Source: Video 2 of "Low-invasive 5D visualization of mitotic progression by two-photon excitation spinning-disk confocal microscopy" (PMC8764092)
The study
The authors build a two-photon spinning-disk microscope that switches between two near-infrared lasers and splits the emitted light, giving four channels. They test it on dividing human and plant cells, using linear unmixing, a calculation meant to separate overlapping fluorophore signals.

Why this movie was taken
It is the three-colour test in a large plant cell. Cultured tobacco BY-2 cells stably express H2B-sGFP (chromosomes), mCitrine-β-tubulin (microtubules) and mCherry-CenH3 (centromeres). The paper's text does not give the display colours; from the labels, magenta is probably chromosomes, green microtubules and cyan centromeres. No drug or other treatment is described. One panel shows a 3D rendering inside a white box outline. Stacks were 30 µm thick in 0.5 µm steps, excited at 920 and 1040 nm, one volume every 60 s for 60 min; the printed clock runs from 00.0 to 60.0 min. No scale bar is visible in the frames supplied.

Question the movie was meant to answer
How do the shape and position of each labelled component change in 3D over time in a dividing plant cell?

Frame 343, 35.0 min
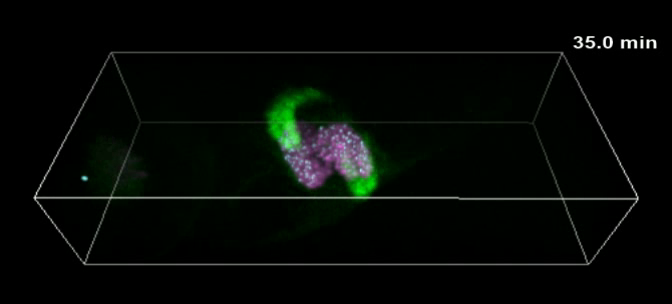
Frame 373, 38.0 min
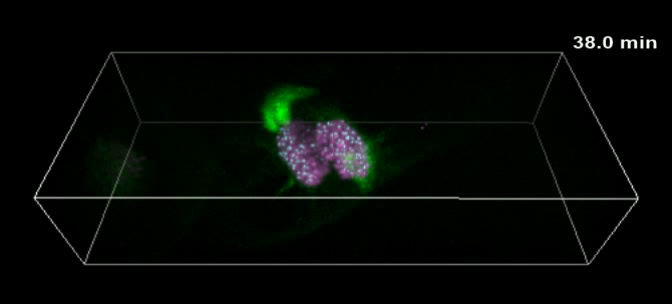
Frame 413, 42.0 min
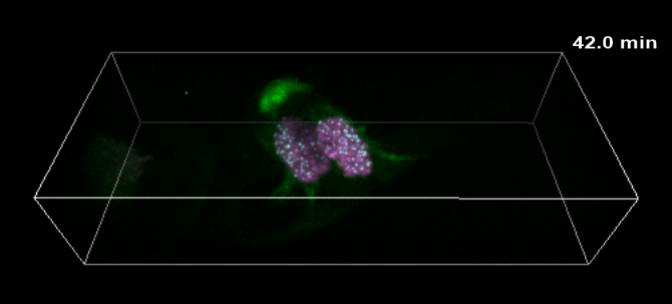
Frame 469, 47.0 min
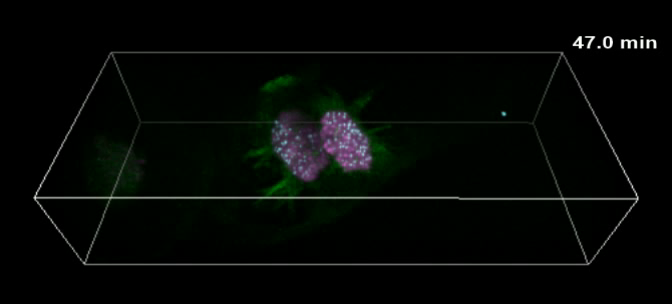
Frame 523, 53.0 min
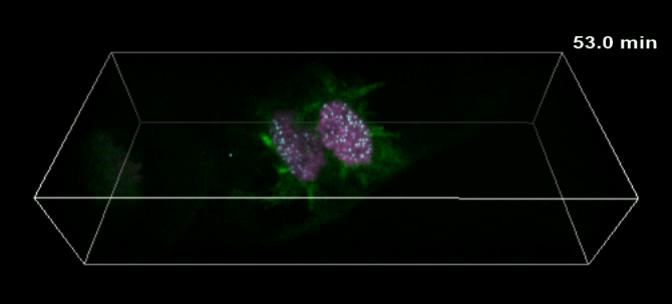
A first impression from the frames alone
Radial microtubules appear first away from the surviving phragmoplast arc, and on the arc's side only as it fades. Seen: at 38-42 min the first strands leave the end of one nucleus opposite the arc and the pole-facing side of its sister, where ring tubulin has gone or is nearly gone. The nuclear ends nearest the dense arc look almost bare. A fan on the arc-facing end of the rounder nucleus becomes clear only at about 45-48 min, as the arc thins to a streak. Known: in other BY-2 cells microtubules grow from re-formed nuclear surfaces late in cytokinesis. Inference: the switch to interphase nucleation may be set locally, with the remaining phragmoplast holding back nearby growth by competing for tubulin or gamma-tubulin complexes, or through a local mitotic-exit signal. The notes describe both events but not this spatial order. Coincident timing or poorer signal on that side is a serious alternative.

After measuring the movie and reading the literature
New microtubules appear unevenly around newborn plant nuclei
In the one dividing tobacco cell that could be followed, the first new microtubules around the two daughter nuclei appear away from the last piece of the division apparatus, but their timing elsewhere gives no consistent sign that this remnant holds back its neighbours.

As a plant cell finishes dividing, the phragmoplast (the ring of microtubules that builds the new wall) breaks up, and microtubules reappear around the daughter nuclei. The first reader proposed that the last piece of ring holds back its neighbours. The tests that would decide this (ablation, raw 3D stacks, more cells) could not be run; everything below comes from one cell in projection.

The sighting is largely real. First strands emerge at 37-38 min from the lower end of the left nucleus and the pole-facing side of the right nucleus, while an arc persists at the upper left. The upper end follows at 46-51 min, as the arc falls from 198 px at 46 min to below threshold at 47 min. Across eight analysis settings, two early sites, one per nucleus, hold at 38 and 40 min; a third early sector does not.

The wider pattern fits poorly. The right nucleus sends out strands while a second dense segment still lies at its lower end. The upper right loses its ring by 32 min yet stays almost bare until about 45 min. Some sectors far from the arc fill only at 47-53 min.

The correlations do not settle it. Onset against distance from the last arc always leans the way inhibition predicts (-0.34 to -0.04) but is never significant. Onset against local ring clearing reaches 0.59 (p=0.02) in one of eight settings and 0.42-0.48 in two others. It falls to between -0.09 and 0.14 once each sector is scaled to its own late brightness. An earlier near-zero result of mine had left out sectors that never filled, and I no longer lean on it.

Visibility matters. Chromatin is dimmest on the upper-left side, and the paper's Figure 3C looks cut flat at its upper face. This may explain the sectors that never fill. It does not explain the upper right, where chromatin is only mildly dim and strands appear later.

No second cell reaches this stage in the movies opened. The text mentions microtubule reorganization around nuclei without any order, and Figure 3 skips the key minutes.

The nearest known work shows BY-2 microtubules leaving former poles and non-facing nuclear surfaces during cytokinesis; perinuclear GCP2 appears before phragmoplast fusion in Arabidopsis. What remains new is the order around the nuclei in one cell. I conclude that this is probably the known return of nuclear microtubules, uneven and coinciding with phragmoplast loss (about 75%). Local inhibition is unsupported but not excluded (about 10%).

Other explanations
Probabilities for contributors overlap.

1. Local inhibition by the surviving phragmoplast (tubulin or gamma-tubulin competition, or a local exit signal), about 0.1. For: early sites far from the arc, upper fan as the arc vanishes, one nominally significant raw correlation. Against: strands beside the lower-right segment, long-bare upper right, late sectors far from the arc. Rapid diffusion of free tubulin makes local depletion unlikely (inference).

2. Optical loss or glow (depth, 30 um stack edge, bright arc hiding strands), about 0.35 as a major contributor. For: dim chromatin at 120-180 deg, persistently weak strands at 100-180 deg at 56-60 min, Fig. 3C. Against: chromatin at 60-120 deg is only mildly dim (84-90) and strands do appear there later, so the upper-right delay is not mainly optical.

3. Geometry of cytoplasmic strands and vacuole limiting where bundles can form, about 0.25 as a contributor; untested.

4. Whole-cell tubulin release as the phragmoplast shrinks: fits the timing, is not local, and cannot be separated from a common clock.

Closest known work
PMC1087477 (passages opened), nearest: in BY-2, EB1-labelled microtubules radiate from former spindle poles and non-facing surfaces of daughter nuclei during cytokinesis. Same: nuclear microtubules coexist with a phragmoplast, with pole-side bias. Left as new: only the order around each nucleus relative to the last arc, in 1 cell.

PMC3212562 (passages opened): Arabidopsis GCP2 gathers around nuclei before phragmoplast fusion and EB1 comets leave the nuclear surface. Differs: no order within a nucleus in the passages read.

PMC10360171 (passages opened): maize markers; nothing on this order in the passages read. PMC4410512: the search words hit only references.

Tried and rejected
- 45-degree sector means: confounded by arc glow; replaced by a ridge filter.
- Near-zero clearing correlations: they omitted never-reaching sectors, so they are no longer used as the main evidence; a check replaces them.
- Sectors at 280-320 deg: dropped because the arc itself triggered onset before 36 min.
- At threshold 8 the 80-100 deg sector gave onset at 36 min, which would contradict the observation; it vanishes at threshold 10 and is not used.
- The Video 2 avi as a replicate: same cell.
- True 3D distances: not possible from a fixed rendering.

